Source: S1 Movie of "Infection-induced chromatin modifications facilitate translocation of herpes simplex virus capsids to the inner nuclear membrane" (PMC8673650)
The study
The authors infect Vero cells (monkey kidney line) with herpes simplex virus 1, whose new capsids (about 125 nm wide) are assembled in the nucleus, and track single capsids in living cells at 4, 8 and 12 hours post infection to relate their positions and motion to the host chromatin.

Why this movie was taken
It is an example of the time series used for tracking. Capsids carry the capsid protein VP26 fused to mCherry (shown in green); DNA is stained with Hoechst 33342 (gray). One panel, one infected cell, a single spinning-disk confocal plane near the middle of the nucleus, at 37°C. Capsids were filmed every 0.1 s for 40 s; the printed clock here runs from 0.0 to 10.0 s. According to the methods, Hoechst was imaged only once before and once after the capsid series, so the gray is probably a still picture. The infection time of this cell is not stated, and there is no scale bar.

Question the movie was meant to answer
How do individual capsids move over seconds, and how do their positions and movements relate to the chromatin around them?

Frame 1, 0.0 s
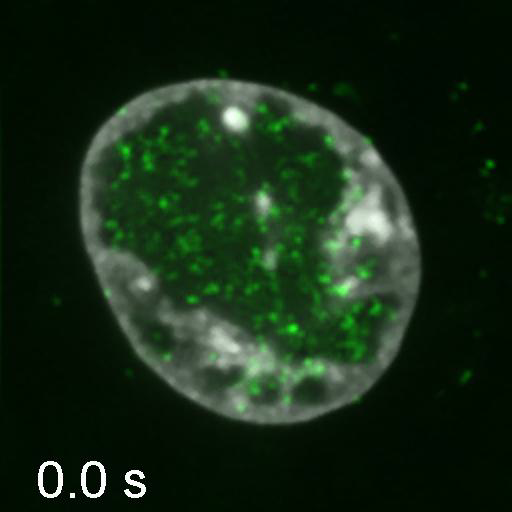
This nucleus has been turned into a herpesvirus factory. In HSV-1 infection, viral DNA is copied and transcribed in replication compartments, while host chromatin is pushed toward the nuclear edge. Capsid proteins are imported, assemble into shells and are packed with viral DNA. At about 125 nm, a capsid is too wide for a nuclear pore, so it must reach the inner nuclear membrane and bud through the envelope. The host chromatin along that membrane therefore lies in its path, and tracking asks whether capsids diffuse, stall or slip through gaps there.

Here the infection is well advanced: a Hoechst-poor region, presumably the replication compartment, fills most of the nucleus, and chromatin forms a peripheral shell, thicker on two sides, with a few compact islands left inside. VP26 marks many puncta, probably single capsids or small clusters, across the compartment, over a faint haze that may be unassembled VP26 or out-of-focus capsids. Capsids also line the inner chromatin border and occupy pockets within the thicker masses, but few lie in the dense outer rim. Sparse puncta outside the nucleus may be capsids that have already left, although incoming virus or a neighbouring cell could also supply them. One frame cannot show motion, so which capsids are free or confined remains open.

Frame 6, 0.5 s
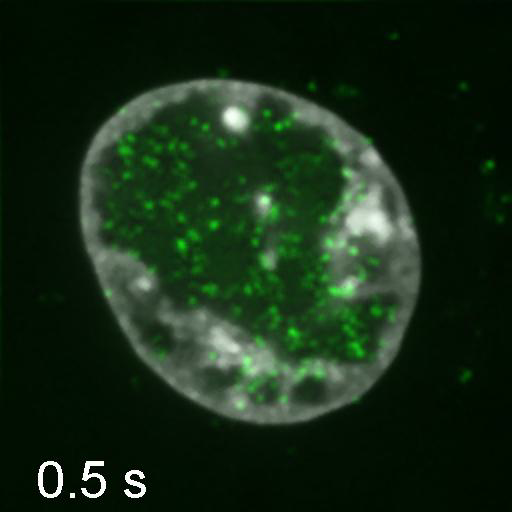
Capsids within the replication compartment are being jostled locally, with no shared drift, which fits thermal diffusion through a crowded interior better than directed transport. In half a second the VP26 puncta across the central compartment have largely rearranged, many shifting, fading or appearing between successive images. At this density, shifting identities and passage through the thin focal plane mean I cannot follow most of them individually.

Mobility is not uniform, but visible chromatin does not simply divide fast from slow. Over 0.3 s the VP26 pattern keeps a correlation of about 0.57 in the compartment, 0.54 among the inner chromatin and 0.51 in its pockets, against 0.79 along the nuclear rim. So the rim capsids stand out as held, while those at the inner border and in pockets rearrange about as fast as the rest. A few bright puncta inside the compartment also barely move, perhaps clusters or tethered capsids. A VP26 spot comes to overlie the upper central chromatin island and remains there through 0.5 s; it could be touching the island or merely overlapping it in depth. Because the Hoechst image is probably a still, movement of the chromatin itself cannot be judged.

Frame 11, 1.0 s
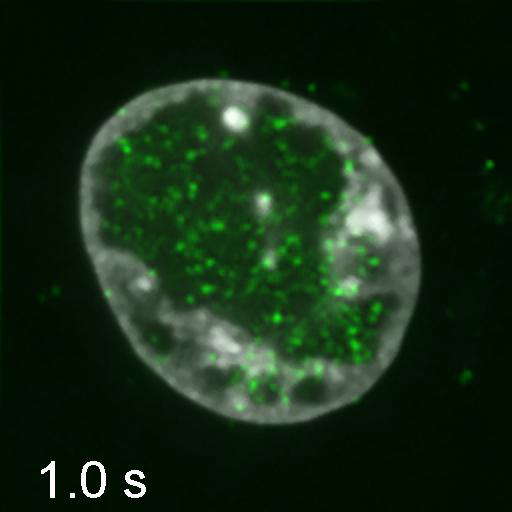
Capsids keep reshuffling within the replication compartment without any net advance toward the envelope, so a second of jostling changes neighbourhoods but not the overall distribution. VP26 puncta in the open interior shift, merge or fade between successive images, in no common direction, while the compartment's lower lobe beside the thick chromatin stays crowded throughout.

Some pauses are brief. A bright group left of the central chromatin islands holds its arrangement until about 0.7 s, then loosens and dims by 0.8 s, so short-lived crowding or temporary trapping, plus movement out of focus, explains it better than a stable cluster. Not every interior group is like that: one just inside the upper left chromatin border changes shape but has stayed bright at the same place since 0.0 s, which leaves a lasting cluster or an unstained anchor possible there.

Signals on the nuclear rim, beside the lower right chromatin mass and over the upper central island stay near their places. These are individual cases: among the inner chromatin as a whole the VP26 pattern changes as fast as in the open interior, so general slowing by chromatin is not shown.

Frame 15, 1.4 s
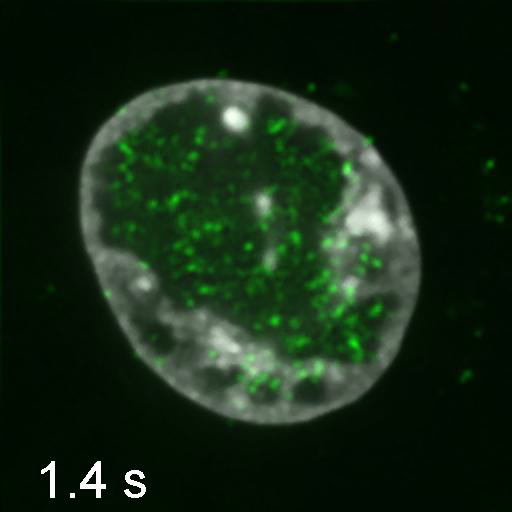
Some capsids that seemed held at chromatin now leave, so contact with it is not a lasting trap for all of them. The VP26 spot over the upper central island fades by about 1.1 s and is gone by 1.2 s; the lower island and the bright mass at the lower right also lose most of their signal by 1.4 s. I should no longer count the upper-island spot as evidence of confinement: a weak, brief association, or a capsid passing above or below the island and then leaving focus, explains it as well.

Other capsids hold their places throughout, including spots on the nuclear rim, at the upper right inner chromatin border and in the right-hand pockets. Capsids around the lower pocket rearrange but stay within its neighbourhood, which fits caging better than rigid binding. One bright spot in the open lower compartment also barely shifts, so slow motion does not require visible chromatin contact. Elsewhere the interior keeps reshuffling without a common direction.

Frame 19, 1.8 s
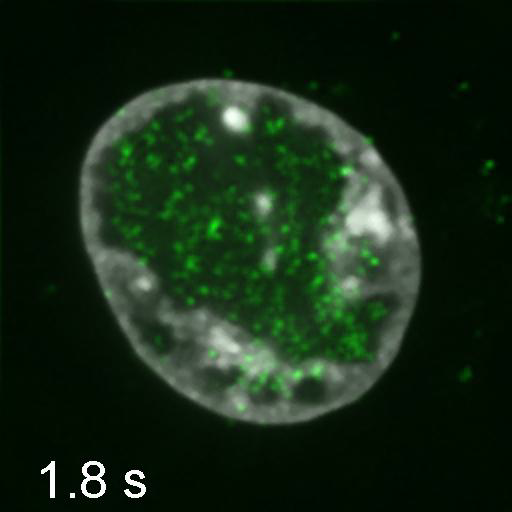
Capsids form another transient bright group in the open interior, again without net movement toward the envelope. Left of the central chromatin islands, VP26 signal that is modest at 1.4 s intensifies by 1.6 s and stays in roughly the same place to 1.8 s while changing shape. Capsids meeting there, or entering the focal plane together, explain this better than assembly of a new shell, since VP26 can brighten this fast simply by repositioning.

The bright, nearly still spot I noted in the open lower compartment dims and loses its distinct outline by about 1.6 s, so it no longer supports lasting confinement away from chromatin. The crowded lower right lobe also breaks into many dimmer puncta yet remains full.

By contrast, the spot at the upper right inner chromatin border holds its position throughout, and two capsids in the right-hand pocket shift only slightly. Such cases are compatible with caging or binding, but capsids among the inner chromatin as a group lose their arrangement nearly as fast as those in the compartment, so a general restriction beside chromatin is not established.

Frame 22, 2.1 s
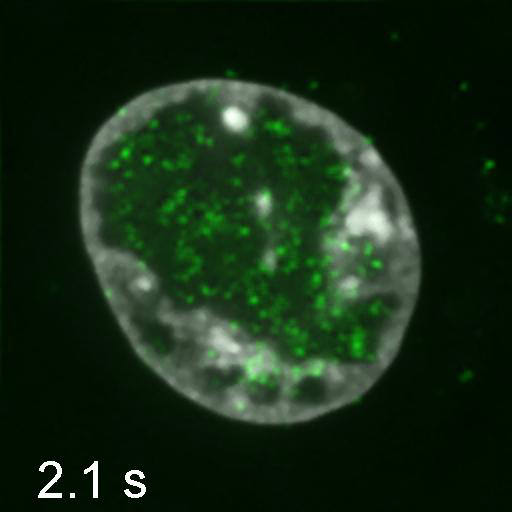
The bright group left of the central chromatin islands comes apart within about 0.3 s, as expected for capsids that met by chance rather than a bound cluster. Its VP26 signal contracts to a compact spot at 1.9 s, loosens at 2.0 s and is a scatter of dim puncta by 2.1 s. Meanwhile the lower right lobe, recently broken into dimmer puncta, regains a bright elongated group. Crowding thus forms and dissolves in different places, still without net movement toward the envelope.

Near chromatin, two spots in the right-hand pocket shift only slightly, and VP26 signal along the lower chromatin border stays in the same neighbourhood while its brightness redistributes. That again looks like small-scale caging. However, the spot at the upper right inner border, which I used as a case of lasting confinement, dims after 1.9 s and is faint by 2.1 s; its capsid may be moving out of focus, so its hold there was probably not rigid in depth.

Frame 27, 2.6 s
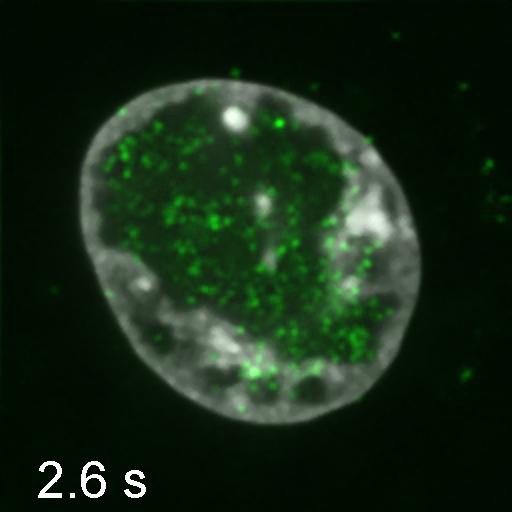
Capsids keep gathering and dispersing in the replication compartment, and one gathering site recurs. VP26 signal left of the central chromatin islands, scattered at 2.1 s, forms a compact bright group again by 2.4 s and holds it to 2.6 s, while the elongated group in the lower right lobe loosens without the lobe emptying. Repeated encounters in a crowded region could explain this, but an unstained structure that slows capsids there is also possible, so my chance-meeting reading is less secure.

Near the upper chromatin border, a diffuse VP26 patch becomes one bright spot by 2.3 s and shifts little through 2.6 s, whereas another spot on the far side of the nearby dense chromatin body lasts only from 2.2 to 2.3 s. Proximity to chromatin alone therefore does not set how long a capsid stays.

Outside the nucleus, a VP26 particle beside the upper envelope brightens by about 2.4 s and creeps along the envelope in one direction. If it is a capsid in the cytoplasm, slow transport is possible, but so is one particle coming into focus beside another.

Capsids in the right-hand pocket shift by small steps without leaving it, and VP26 signal persists in a small lower left pocket, flickering in strength.

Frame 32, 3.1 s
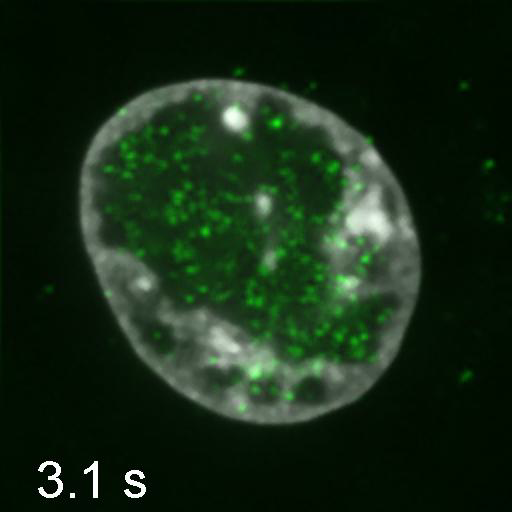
Capsids go on mixing in the replication compartment, and those among the inner chromatin rearrange about as fast; only capsids on the nuclear rim are clearly held. Over 0.3 s the VP26 pattern keeps a correlation of about 0.51 in the compartment and 0.44 to 0.48 among chromatin and in its pockets, against 0.83 at the rim. The bright group left of the central chromatin islands loosens from 2.7 s and has scattered by 2.9 s, yet VP26 puncta still populate that area at 3.1 s. A loosely crowded zone with chance bright encounters fits this better than one stable cluster, though weak trapping remains possible. Below it, an isolated punctum holds its place from 2.7 to 3.0 s and then dims, another pause away from visible chromatin.

The spot near the upper chromatin border stays for the whole interval, elongating at 2.9–3.0 s and rounding up again, perhaps as a second capsid passes by. VP26 signal also returns at the upper right inner border from 2.9 s; whether this is the capsid that faded earlier or a new one cannot be told.

Capsids in the lower and right-hand pockets move about without emptying them, and one in the lower chromatin shell close to the rim hardly moves. Pocket walls may bound how far a capsid travels without slowing its local motion; none visibly passes through the chromatin.

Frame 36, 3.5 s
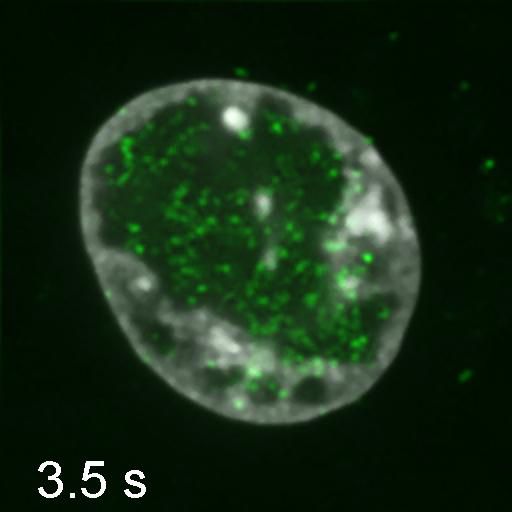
Capsids in the open compartment keep changing neighbours within tenths of a second, and those in chromatin pockets do much the same within a smaller space. A VP26 group below the lower central island has dispersed by 3.3–3.4 s, and short curved arrays of puncta appear beside the upper left chromatin border, where bright signal has sat since the start; the curve is probably a chance alignment rather than a track.

Chromatin contact does not decide who pauses. One bright punctum left of the central islands moves only slightly through 3.4 s before dimming, so a capsid can pause, or diffuse slowly, away from visible chromatin. In the right-hand pocket a VP26 spot brightens almost in place from 3.3 s, as expected if a confined capsid comes into focus, although a second capsid joining it would look similar. Capsids in the lower pocket rearrange without leaving, and the one near the lower rim shifts slightly. The spot near the upper chromatin border dims after 3.2 s but stays close by. None visibly crosses the chromatin shell.

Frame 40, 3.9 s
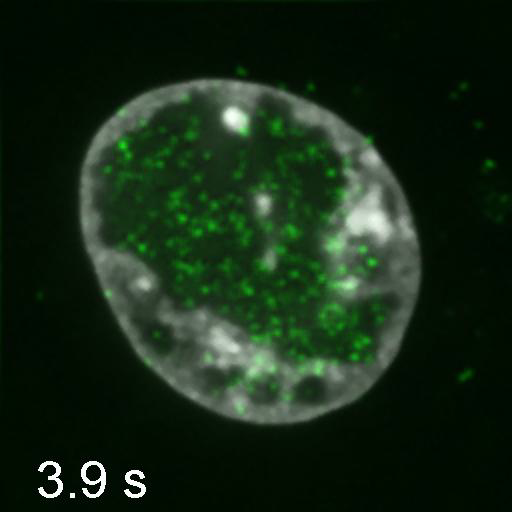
Capsids in the open compartment can hold a loose arrangement for a few tenths of a second before it breaks up, so local mixing is uneven as well as fast. A curved row of VP26 puncta left of the lower central island borders a capsid-poor patch from 3.5 to 3.8 s, then breaks into separate puncta by 3.9 s, while the patch beneath it stays sparse. Something unstained may exclude capsids there, though chance spacing is possible over so short a time. A small ring of puncta beside the lower right chromatin mass, clear only at 3.9 s, could be equally accidental.

In the right-hand pocket, the bright spot of 3.5 s gives way to at least two nearby spots by 3.7 s, which remain in the pocket. This favours overlapping capsids over the single capsid coming into focus that I preferred earlier. Capsids at the upper right inner border and in the small lower left pocket barely shift, again consistent with local restriction near chromatin.

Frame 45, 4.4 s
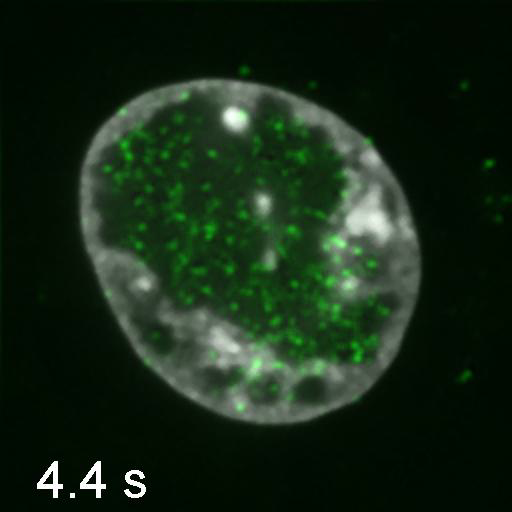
Capsids in the open compartment keep trading neighbours within a tenth of a second. The small ring of VP26 puncta beside the lower right chromatin mass has gone by 4.0 s, so it was probably a chance alignment rather than capsids coating a round body. The sparse patch left of the lower central island lasts longer: puncta shift around it but leave it thinly occupied, and it is outlined again at 4.3 s before its border breaks up at 4.4 s. That recurrence makes an unstained obstacle somewhat more plausible, though random gaps can also persist this long.

Next to chromatin, capsids hold their neighbourhoods. Two spots in the right-hand pocket move only slightly, and VP26 signal in the chromatin at that pocket's inner edge stays put while brightening by 4.3–4.4 s. Capsids in the lower pocket, near the lower rim and in the corner of the lower right lobe also stay close, consistent with caging or weak binding. I see none entering the dense shell and crossing it.

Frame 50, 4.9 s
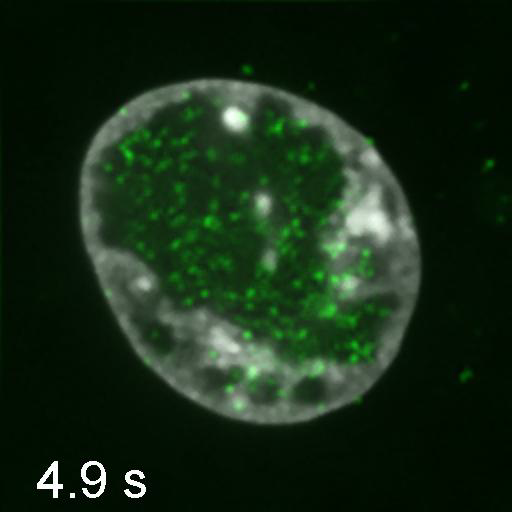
Capsids gather against the inner side of the lower right chromatin mass, where VP26 signal that is hazy at 4.5 s becomes a brighter, broad patch by 4.8–4.9 s. Because it grows over several tenths of a second beside chromatin, slowed capsids crowding at that edge are plausible, but overlap in depth would look the same, and earlier groups of this kind dispersed.

In the open compartment, left of the central islands, a compact group forms again at 4.8–4.9 s near the earlier gathering site. This recurrence modestly supports weak local slowing there, though chance encounters remain possible. The patch beside the lower island stays sparse while puncta around it rearrange, so an unstained obstacle remains possible.

At the lower chromatin border, one VP26 spot appears by 4.7 s and hardly shifts through 4.9 s. Capsids in the right-hand and lower pockets change arrangement without leaving, and signal at the right-hand pocket's inner edge persists, dimmer. None visibly crosses the shell.

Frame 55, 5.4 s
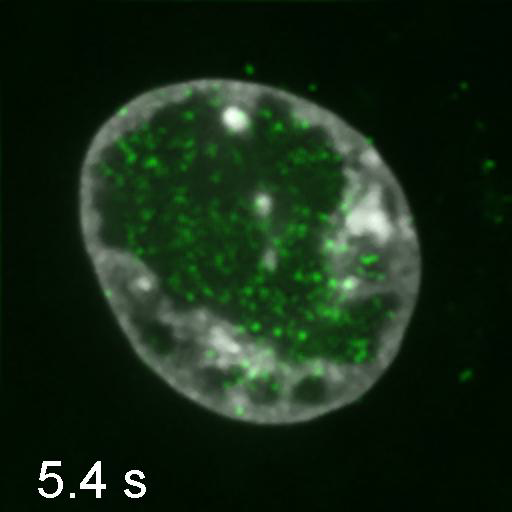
Crowding at the inner side of the lower right chromatin mass loosens again, so the capsids there were not held as one stable cluster. The VP26 patch spreads into a streak by 5.1 s, brightens briefly at 5.3 s and is a dimmer scatter by 5.4 s; repeated partial regrouping still allows weak slowing at that edge. The compact group left of the central islands disperses after 5.0 s, as its predecessors did.

A different pause appears in the open lower compartment: two neighbouring bright puncta keep almost the same positions and spacing from 5.2 to 5.4 s. Local crowding or an unstained structure may slow them, although slow diffusion by chance remains possible.

VP26 signal strengthens over the compact chromatin body at the lower right and stays from 5.2 s, through contact or overlap in depth. Capsids in the right-hand pocket change from a paired to a streaked arrangement without leaving, as caging predicts. I see no passage across the shell.

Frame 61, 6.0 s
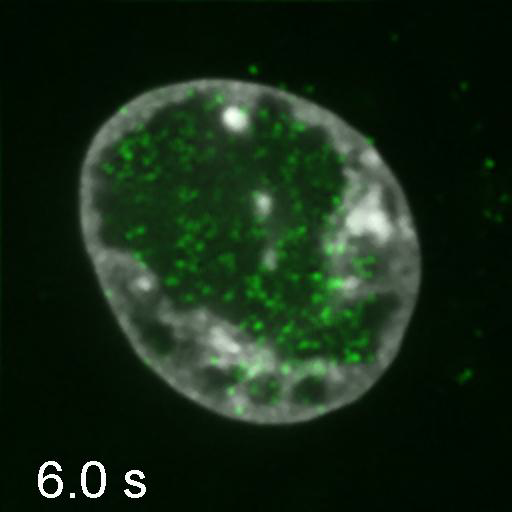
Capsids beside the compact lower right chromatin body stay close to it for the whole interval while those in the open compartment keep mixing. The VP26 signal over this body elongates at about 5.6 s, then lies mostly against its inner side by 5.9–6.0 s. Small steps along its surface fit weak binding or caging better than rigid attachment, though one capsid replacing another would look similar.

The two puncta I noted pausing in the open lower compartment lose their arrangement by 5.5 s, so that pause was brief. Another spot touches or overlaps the lower central island at 5.7–5.8 s and is gone by 5.9 s, so visible chromatin does not always retain capsids. VP26 signal also enters the sparse patch beside this island at 5.7–5.8 s and again at 6.0 s, weakening my suggestion of an unstained obstacle.

Capsids in the right-hand pocket go from bright streaks to dimmer scattered puncta without visibly leaving, and the one near the lower rim hardly moves. None visibly crosses the shell.

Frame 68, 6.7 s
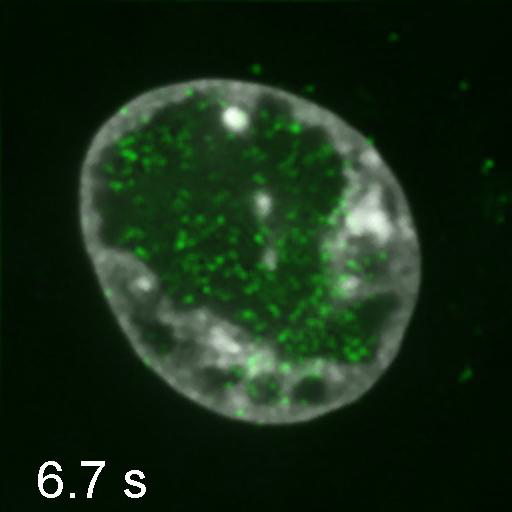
Capsids leave the compact lower right chromatin body, so its hold is temporary. The bright VP26 signal at its inner side weakens from 6.1 s, and by 6.4–6.5 s only dim signal remains, with small puncta nearby again at 6.6–6.7 s. After about a second of association, weak, reversible binding or loose caging fits better than firm attachment, although loss of focus would look the same. The neighbouring patch at the inner chromatin edge also brightens to 6.2 s and then fades.

In the open compartment, the bright group below the lower central island breaks up by 6.4 s, and puncta spread more evenly. One punctum above the upper island from 6.4 s and another between the islands from 6.5 s shift only slightly, so brief pauses also occur beside these islands.

The VP26 particle outside the upper envelope reaches the end of a slow run: since about 1.5 s it has advanced along the envelope by a tenth of the nuclear width, nearly always in the same direction, while edging away from it. That steadiness suits microtubule transport better than free diffusion, though no microtubules are labelled. Inside the nucleus none visibly crosses the shell.

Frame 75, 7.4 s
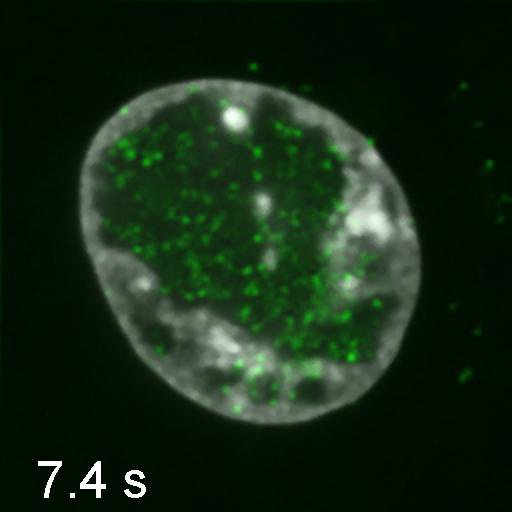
Capsids in the corner of the lower right lobe stay where the compartment meets chromatin, while those in the open interior keep exchanging neighbours. The VP26 group there tightens from several puncta into a bright spot by 6.9 s, and a smaller spot remains almost in place from 7.2 to 7.4 s. Capsids probably overlapped and then separated, leaving one or a few slowed in the corner; the frames cannot separate caging from weak binding.

Other sites regain capsids. VP26 signal forms a hazy band along the inner edge of the lower right chromatin mass by 7.2–7.4 s. In the nearly empty upper arm of the lower right lobe, which runs toward the rim beneath a thin chromatin strand, a single punctum appears at 7.3–7.4 s. A spot in the small lower left pocket is faint at 7.0 s, bright by 7.2 s and then barely shifts. Such recurrence fits reversible slowing near chromatin, or movement through focus. The punctum between the central islands brightens by 6.9–7.0 s, fades at 7.1–7.2 s, and signal returns nearby, so continuous retention is uncertain. None visibly crosses the shell.

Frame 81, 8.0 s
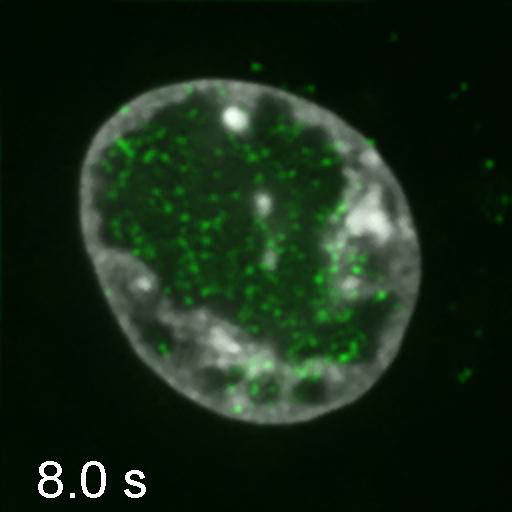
A capsid in the narrow arm of the lower right lobe settles against chromatin, the clearest single hold so far. The VP26 punctum that appeared there at 7.4 s moves over about 0.3 s to the edge of the thin chromatin strand below the right-hand pocket, then shifts by no more than about its own width from 7.7 to 8.0 s. So few other puncta lie nearby that exchange of identities is unlikely. Brief binding to the strand, or a small niche in it, could hold it; passage through the strand is not seen.

Capsids reappear in the right-hand pocket. VP26 signal there is dim at 7.4 s but resolves into several distinct spots by 7.8–8.0 s, close beside the compact chromatin body. I see no stream of capsids entering from the compartment, so residents rising into the thin focal plane are the simpler reading, though entry from above, below or the adjacent edge is possible.

The hazy VP26 band along the inner edge of the lower right chromatin mass gathers into a streak at its lower tip by 7.7 s, then becomes separate spots, again a loose and reversible crowding. In the corner of the lower right lobe, a bright spot persists to 7.9 s and belongs to a curved group at 8.0 s. None visibly crosses the shell.

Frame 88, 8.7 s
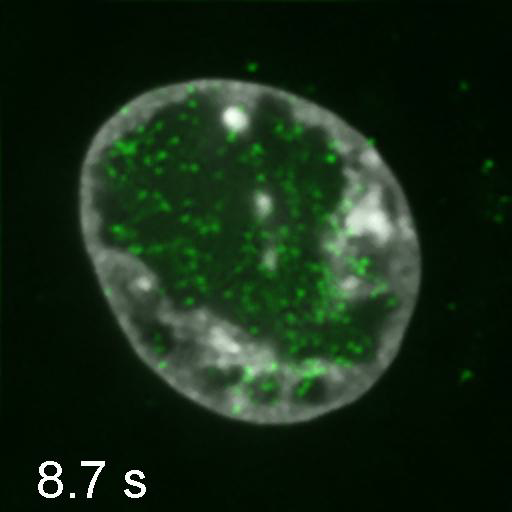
Capsids now appear deeper in the peripheral chromatin at two places, the nearest this movie has come to showing progress toward the envelope. In the small lower left pocket, VP26 signal brightens to 8.4–8.5 s, stretches outward at 8.6 s and by 8.7 s has split: one spot remains in the pocket and another lies within the dense shell beyond it, about half as far from the nuclear edge. Two overlapping capsids separating, one of them entering a gap in the shell, explains this sequence well, although a second capsid rising into focus could look the same.

The second place is a larger pocket in the lower chromatin shell, almost empty at 8.0 s. VP26 signal over the chromatin between it and the compartment strengthens from about 8.1 s, spreads into the pocket at 8.3–8.5 s, and by 8.6–8.7 s an oblique row joins border and pocket. That order favours entry through a gap from the crowded border over capsids simply rising into focus, without showing one capsid making the whole crossing.

The curved group in the corner of the lower right lobe stays bright to 8.1 s, then loosens, so retention there is reversible. Capsids in the right-hand pocket rearrange without emptying it. No capsid is seen to traverse the shell completely.

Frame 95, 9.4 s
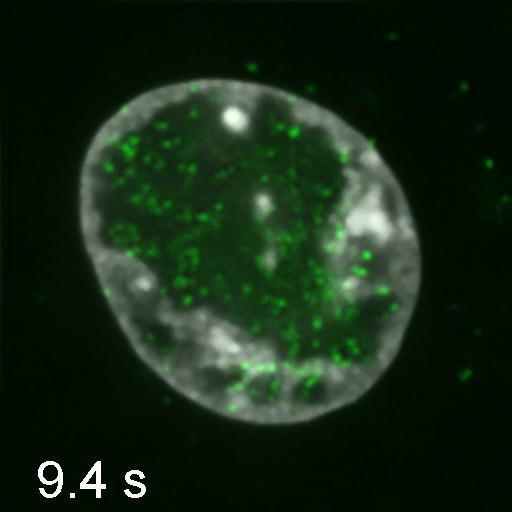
A capsid that reached the dense lower left shell is held there. The outer of the two VP26 spots seen at 8.7 s stays between the small pocket and the nuclear edge to 9.4 s, shifting by about its own width along the shell and no closer to the envelope. A tight gap or binding to chromatin could stop it, as could the lamina lying beyond. In other cells, electron and X-ray imaging found capsids in low-density gaps through the peripheral chromatin [PMC5378911].

The capsid beside the thin strand in the lower right lobe has a neighbour nearer the rim, where the lobe narrows to a tip. From 8.8 to 9.4 s this second VP26 spot hardly moves, and with few other puncta nearby it is good evidence for local confinement.

The lower-shell pocket remains occupied, but its VP26 row is not rigid: it shortens, shifts toward the compartment side by 9.1 s, lengthens again and becomes one bright spot at 9.3 s, as expected for mobile capsids within walls. In the right-hand pocket, the bright group of 8.7–8.9 s separates into distinct spots by 9.3–9.4 s. In the open compartment, a ring-like group left of the lower island keeps its rough form from 9.2 to 9.4 s; earlier rings dissolved. None visibly crosses the shell.

